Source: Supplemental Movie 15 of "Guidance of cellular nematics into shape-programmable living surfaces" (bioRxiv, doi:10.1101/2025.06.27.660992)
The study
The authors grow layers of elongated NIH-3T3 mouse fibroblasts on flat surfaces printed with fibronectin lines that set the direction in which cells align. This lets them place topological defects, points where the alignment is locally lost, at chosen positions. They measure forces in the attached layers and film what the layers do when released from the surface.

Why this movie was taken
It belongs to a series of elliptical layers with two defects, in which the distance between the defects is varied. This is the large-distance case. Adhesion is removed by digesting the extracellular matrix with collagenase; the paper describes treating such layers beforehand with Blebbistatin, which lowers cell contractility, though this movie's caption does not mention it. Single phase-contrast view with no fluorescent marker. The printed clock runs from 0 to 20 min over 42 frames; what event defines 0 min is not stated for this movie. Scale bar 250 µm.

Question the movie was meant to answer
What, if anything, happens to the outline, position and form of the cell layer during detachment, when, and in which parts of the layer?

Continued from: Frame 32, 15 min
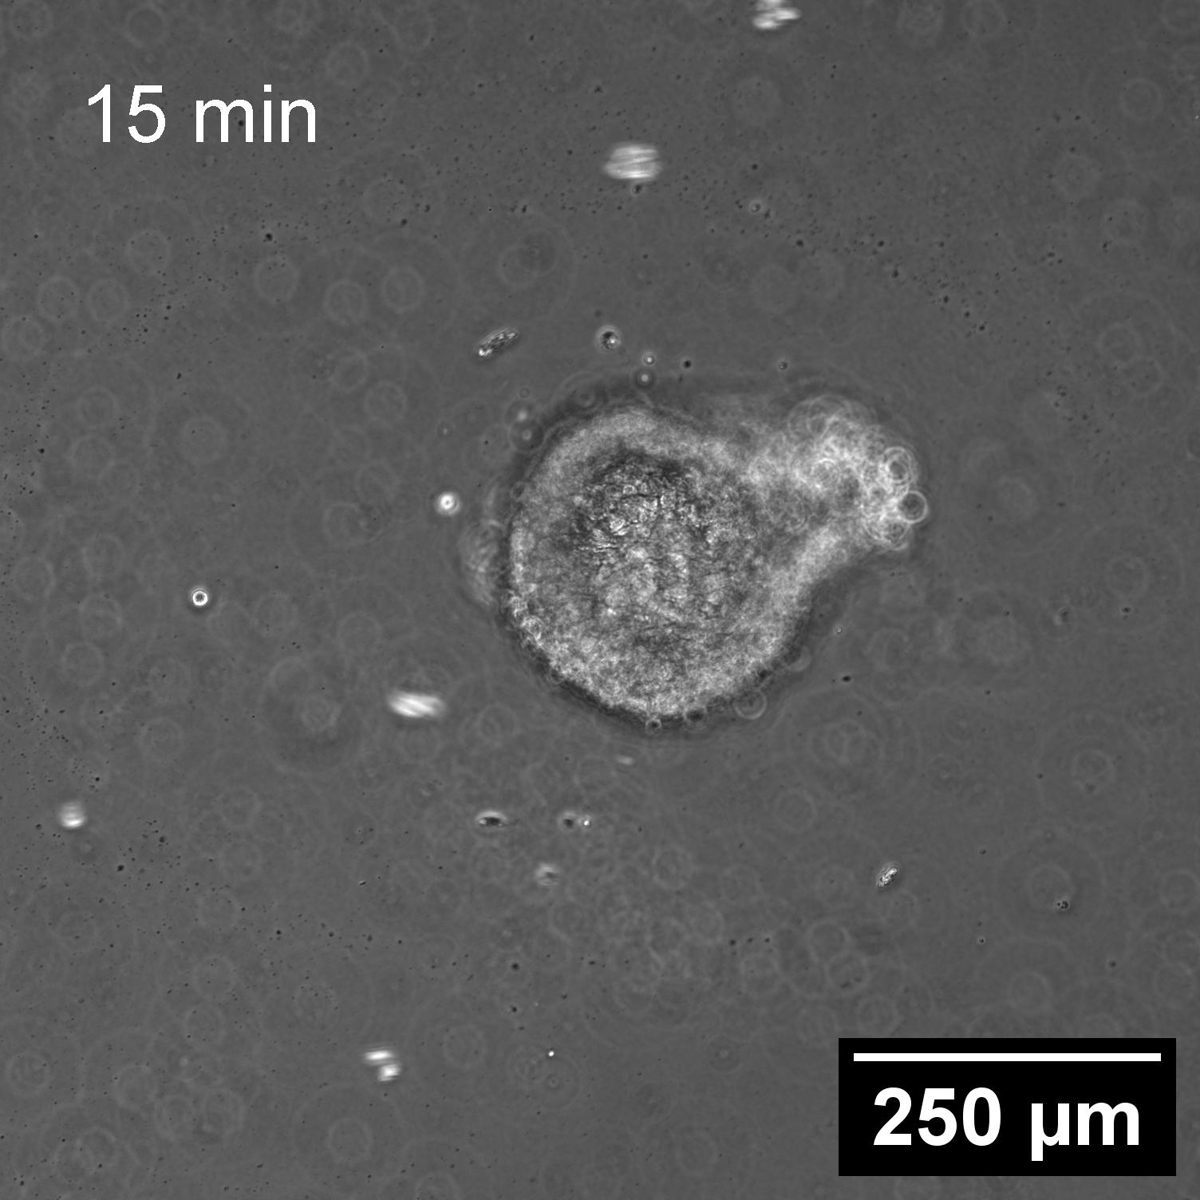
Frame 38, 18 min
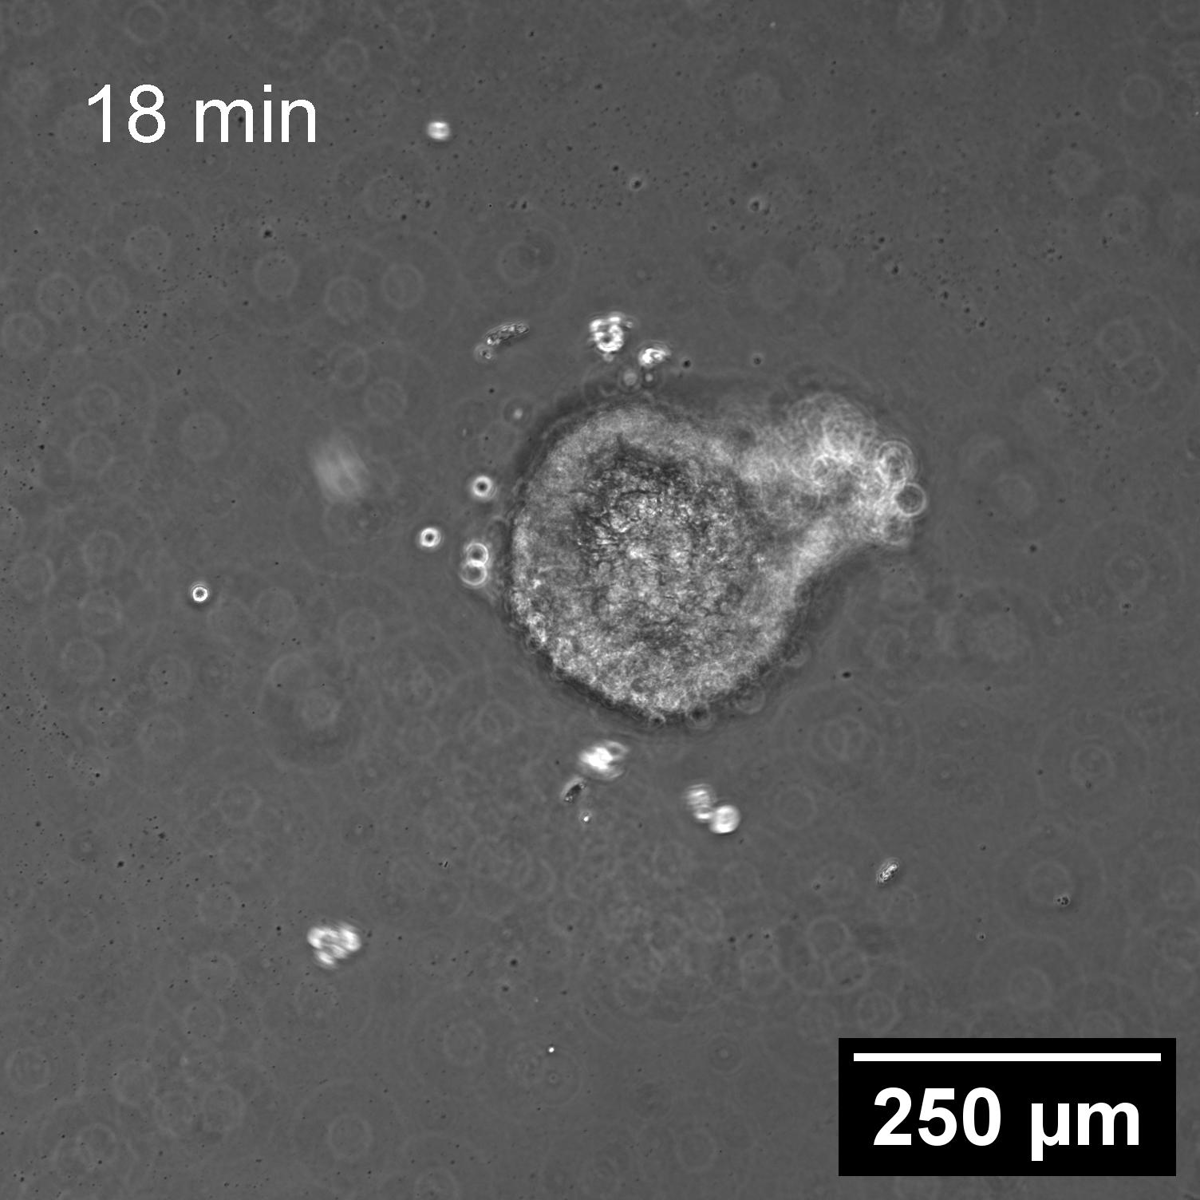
The cup holds its form. What motion remains is slight and shared by the whole body: the faster tip's wall draws in by about 3 µm, and the spout's end moves about 2–3 µm inward and as far toward the upper flank, while the neck beside it shifts no more than about 3 µm. The floor shortens by 1–2% lengthwise. The remaining drive is therefore not confined to the folded flap; it looks like the last of the same slow closure, through viscous relaxation or weak myosin pull.

The floor's bright patch near the upper flank dims and its furrows soften, while some recognizable central cells keep their places. Slight tilting, rounding or a height change could explain this.

Loose rounded cells and clumps now gather around the cup, but they are not being shed by it: several drift inward from different sides and slow or stop near its rim. Weak flow toward the cup, or cells catching on residual matrix, could do this. The faster tip's crescent is partly hidden behind two such cells, so its apparent fading is not clear evidence of closure.

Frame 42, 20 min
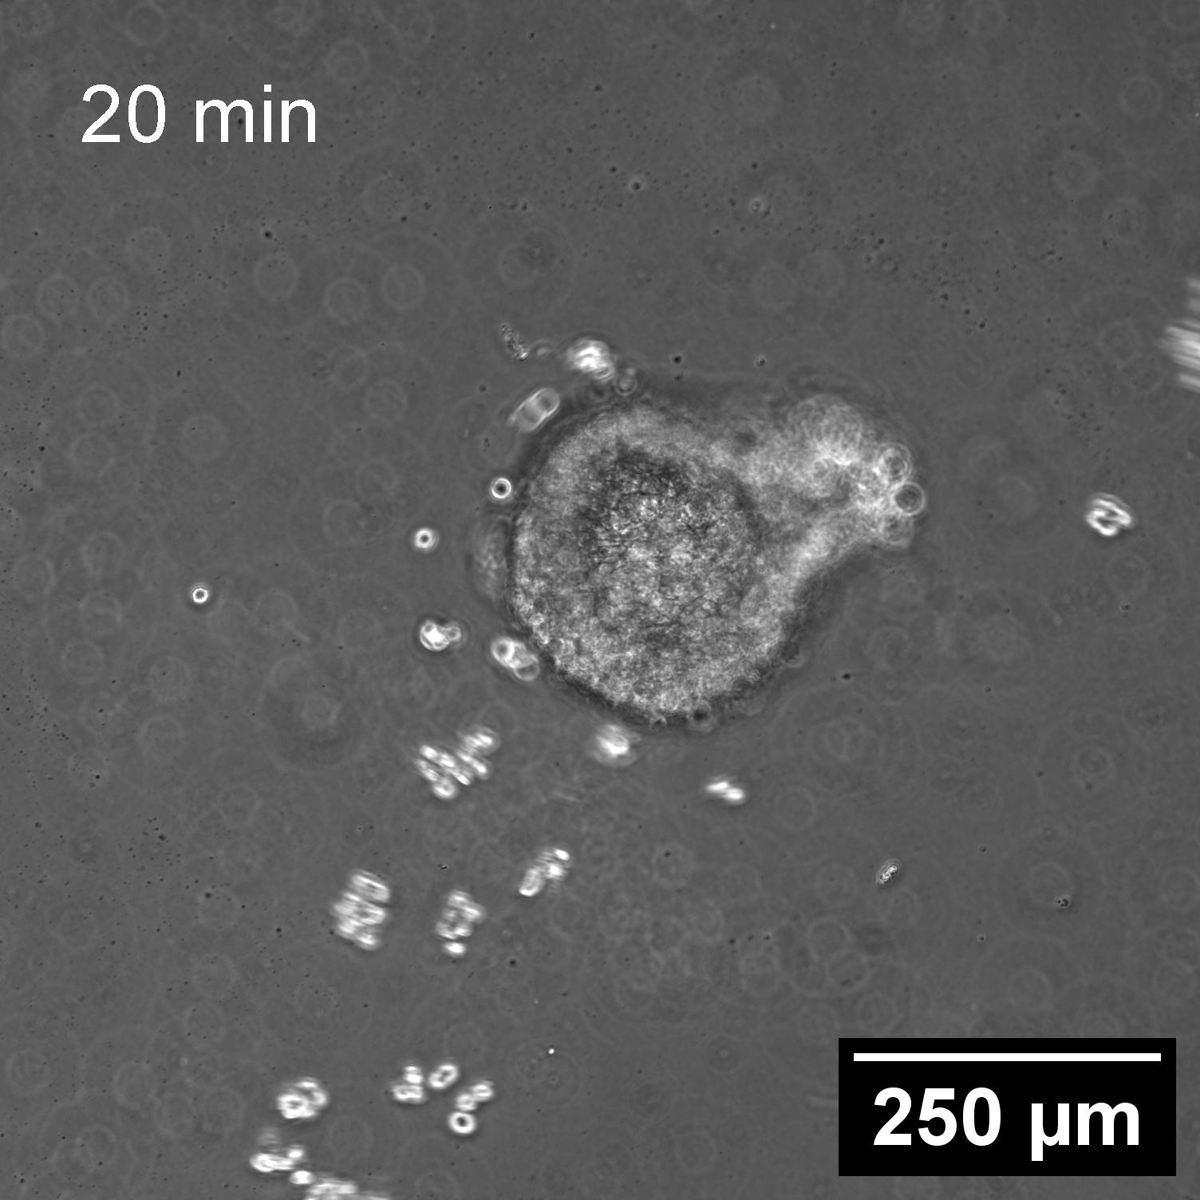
The cup has essentially reached its resting form. Over the last two minutes its main wall and lower flank stay within a few micrometres, the spout's end holds, and the floor shortens by only about 1%. The faster tip's crescent is visible again now that the cells in front of it have moved, so the earlier fading was masking rather than closure. The floor's furrows near the upper flank soften further, probably from slight rounding, tilt or a change in height.

More clumps of rounded cells drift in from outside the field, some fast enough to streak, and several stop near the rim. They probably come from other tissue loosened by collagenase. The cup stays put among them, so it keeps some contact with the surface or is simply too large and heavy to be carried.

Overall, the sheet released from its tips inward, and its middle shortened to a little under half its length along the cells while keeping its width, mostly in the first few minutes and then by long creep. That suits release of stored tension patterned by alignment. Peeled NIH-3T3 sheets also contract most along their cells, even with drugs that disturb actin remodelling [PMC13274700], so elastic recoil is plausible. The movie itself cannot separate it from residual myosin pull, nor show that the defects caused the asymmetry.

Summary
The fibroblasts start as a coherent, patterned sheet of about 880 by 600 µm. Their alignment probably sets the direction of stored tension, which surface anchorage balances until collagenase weakens it. By 1 min the sheet lets go at both tips and shortens mostly along its length while its flanks hold. Release then spreads around the rim, and by 2 min the outline is nearly round, about 480 by 470 µm, with the last corner anchor lost.

From there the sheet shortens along its cells and bends at once. Between 1 and 4 min central tissue shrinks to about 60% of its length along the cells, and by 20 min to a little under half, while its crosswise size changes by only a few percent. Meanwhile the rim appears to lift into a wall and the in-focus floor shrinks, probably making a cup. Closure slows steadily from 3 min and is nearly over by 15 min. Tissue at the slower tip gathers into a one-sided spout that remains at 20 min. Cell contacts and remaining matrix hold the sheet together throughout. Fast recoil followed by creep suits viscoelastic release, but residual myosin pull could contribute.

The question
The movie answers this largely. The outline changes from ellipse (0 min) to near-circle (2 min) to a compact body with a spout (4–20 min), with most loss in the first 4 min. The tips lead; the flanks and one corner by the slower tip follow. The centre keeps its position but not its length, so it is the point on which the sheet converges and need not be anchored. Because central width is kept, the outline's crosswise loss must come largely from flanks folding up. Crease, flap and blurred rim at 2–4 min support this. In the paper's companion bowl-forming layer, nuclei at the imaged base plane vanish from a similar blurred rim and stay visible in the floor.

True height and strain in the walls remain unresolved. The paper's short-distance layer also shortens but ends as a folded, two-lobed body; with one sheet each and no confirmed Blebbistatin state, this cannot show what defect distance or contractility contributes.

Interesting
1. Central tissue shortens by half along its cells without narrowing. Peeled NIH-3T3 sheets on striped surfaces contract by about 70% along and 49% across their alignment [PMC13274700], so the lack of crosswise loss here is striking. Bending of the flanks may take up the crosswise stress, or tension may be more directional in these layers. I am confident in the strain, since tracked cells agree, but not in its cause. Tracking nuclei in three dimensions, with and without Blebbistatin, would test it.

2. The spout develops only at the slower tip and ends up pointing toward the upper flank, away from the lower corner that let go last. So the last anchor alone does not set its direction, and each end has a defect. Uneven release may still choose which end protrudes; the paper's companion bowl is also lopsided. Freeing a chosen tip first by local laser cutting, with replicates, would test this.

3. The sheet leaves an almost cell-free footprint with two exceptions. A tailed cell is uncovered between 1 and 2 min close to the faster tip's former defect, later rounds up, and stays through 20 min. A small clump of cells or residue remains where the last corner held. Strong local adhesion explains the clump; weaker cohesion at the defect core could explain the cell, but one cell may be chance. Mapping left-behind cells and matrix across many sheets would tell.

